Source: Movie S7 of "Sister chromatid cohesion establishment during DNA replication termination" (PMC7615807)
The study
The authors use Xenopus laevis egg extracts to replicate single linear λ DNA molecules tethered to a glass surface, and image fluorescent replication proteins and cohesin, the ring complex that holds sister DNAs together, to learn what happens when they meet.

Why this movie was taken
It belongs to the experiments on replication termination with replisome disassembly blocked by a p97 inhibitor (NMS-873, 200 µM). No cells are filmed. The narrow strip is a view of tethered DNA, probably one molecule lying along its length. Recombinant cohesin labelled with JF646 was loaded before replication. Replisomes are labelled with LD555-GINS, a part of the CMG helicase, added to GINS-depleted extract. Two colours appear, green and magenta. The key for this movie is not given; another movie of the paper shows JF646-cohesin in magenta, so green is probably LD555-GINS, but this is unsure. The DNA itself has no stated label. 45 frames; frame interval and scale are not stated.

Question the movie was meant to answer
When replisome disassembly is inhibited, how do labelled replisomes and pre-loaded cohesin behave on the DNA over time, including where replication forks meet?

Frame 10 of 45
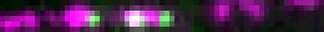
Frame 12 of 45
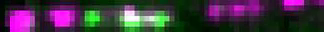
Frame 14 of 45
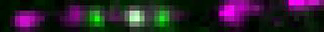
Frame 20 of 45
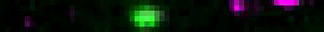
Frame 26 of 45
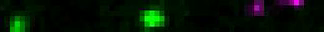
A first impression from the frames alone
Faint cohesin trails two forks at a nearly constant distance, as if travelling with them. Seen: a dim cohesin patch lies behind the right inner fork in frame 14 and moves left as the fork does. By eye it keeps a gap of about three to four camera pixels through frame 19, and stays beside the merged focus until frame 23. A second dim patch similarly follows the leftmost fork in frames 14-18. The left inner fork shifts much less over this time, so common DNA drift does not account for all of it. The notes record these patches as rings perhaps passed by forks, but not that they follow. Inference: rings may be tethered to the replisome or held by sister-DNA structure or compaction behind it. Freely sliding rings would be expected to spread instead. The signal is near the detection limit.

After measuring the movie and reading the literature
Faint cohesin moves leftward behind one fork
On one DNA molecule a weak cohesin spot kept a nearly steady distance behind a moving replication fork for five frames, but a second spot did not, and the cause was not tested because recoil of a freed sister DNA could give the same picture.

First, what is missing. The cause of the movement cannot be tested here: the DNA is unstained, there is one molecule, and no second inhibitor movie. Steady following holds for 1 of 2 patches, for five frames, and for 0 of 1 patch that could be tracked elsewhere.

When a replication fork meets a cohesin ring, the ring may be pushed, lost, or left on copied DNA. The first reader saw dim cohesin keeping its distance behind two forks.

The right patch is real. It is well above background and compression halo and appears in the paper's own cohesin panel of this molecule. In frames 15-19 it lies 2.7-3.2 camera pixels behind the right inner fork. In frames 21-23, beside the merged forks, the gap is 3.6-4.9.

The left patch does not follow: it moves 0.6 pixel while its fork moves 1.8.

How strong is the right-hand case? Fork and patch each move 2.3 pixels, but three other marks move 1.0-1.5 the same way, leaving about 1.3 pixels. A locked patch fits best (chi-squared 1.2); a stationary one gives 5.8-21.4 according to the drift mark, falling to 1.8 for two marks when one frame is dropped. The patch's steps correlate 0.94 with its fork, but 0.91 with the opposing fork. In Movie S4 a cohesin on copied DNA is left behind, its gap growing from 7.4 to 11.6 pixels; none of 11 overlapping windows is as steady as here, though that track is noisier. So co-movement is favoured, not established.

It would not need a link to the replisome. Both DNA ends are held by biotin. When one replisome runs off an end, the unheld sister recoils and travels with the remaining replisome (fig. S10); cohesin can travel with it (fig. S13C), and the fig. S9 caption calls this the likely cause of moving cohesin. Here, one frame after the right outer fork is last seen, the right inner fork jumps 2 pixels left while the left inner fork stays still. This suits recoil, but it is a single event, and the patch was not seen being swept in.

The source plots the patch without comment, and its marked transfer examples look stationary. I saw no clear second case in the enlarged inhibitor examples of fig. S15 (by eye). A later reconstitution could not tell pushing from transfer for co-migrating cohesin.

My reading: sister recoil plus drift 50%, stationary within error 28%, diffusion 12%, replisome tether 8%, artefact 2%. New here is only a gap measured on one molecule.

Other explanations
(1) Cohesin stationary on DNA, with drift, stretch and localisation error giving the apparent following: ~28%. For: left patch, f21-23, correlation with the unrelated fork 0.91, single-frame removal can bring chi2 to 1.8. Against: chi2 5.8-21.4 over f15-19; no S4 window is so steady, though S4 positions are noisier and those windows overlap. (2) Diffusing ring that happened to move left: ~12%; five positions cannot exclude it. (3) Ring tethered to the replisome or to structure behind it: ~8%. For: locked chi2 1.2, gap range 0.5 px. Against: ~3 px is ~2 kb, too far for a direct protein contact (inference); gap wider after convergence; left patch and S4 do not follow. (4) Codec or colour bleed: ~2%; halo control far weaker and the patch is in the paper's figure.

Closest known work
PMC7615807 (source, opened) is nearest: same molecule and assay; rare stationary transfer, and collapsed sister DNA and cohesin moving with a replisome. What remains as new is only a measured gap in one molecule, over five frames. PMC7619401 (opened, passages): reconstituted replisomes; cohesin co-migrates with the replisome and leading-strand product, and pushing versus transfer could not be told apart; 18% passage. Differs: there the cohesin is diffraction-limited with the product, not ~2 kb behind. PMC8229022 (opened, passages): review of bypass models, no such measurement. The source's ref. 33 reports cohesin incorporated into replicated DNA in Xenopus extract (known only through); not found or opened.

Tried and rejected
Missing tests, not possible here: many molecules, raw kymographs, DNA stain to show collapse. Run at this check: each drift mark alone, leave-one-frame-out, recoil at outer-fork loss, S4 five-frame windows; S15 by eye (41, 42). Correction: the first report omitted the right-blob reference (21.4) and quoted 5.8-11. Free three-Gaussian fits were unstable in f14 and f20-22, so middle components were fixed. Patch undetected in f10-13 (amplitude 0-2). The +0.22 px/frame slope over eight frames pools before and after convergence, so it is not proof of widening.

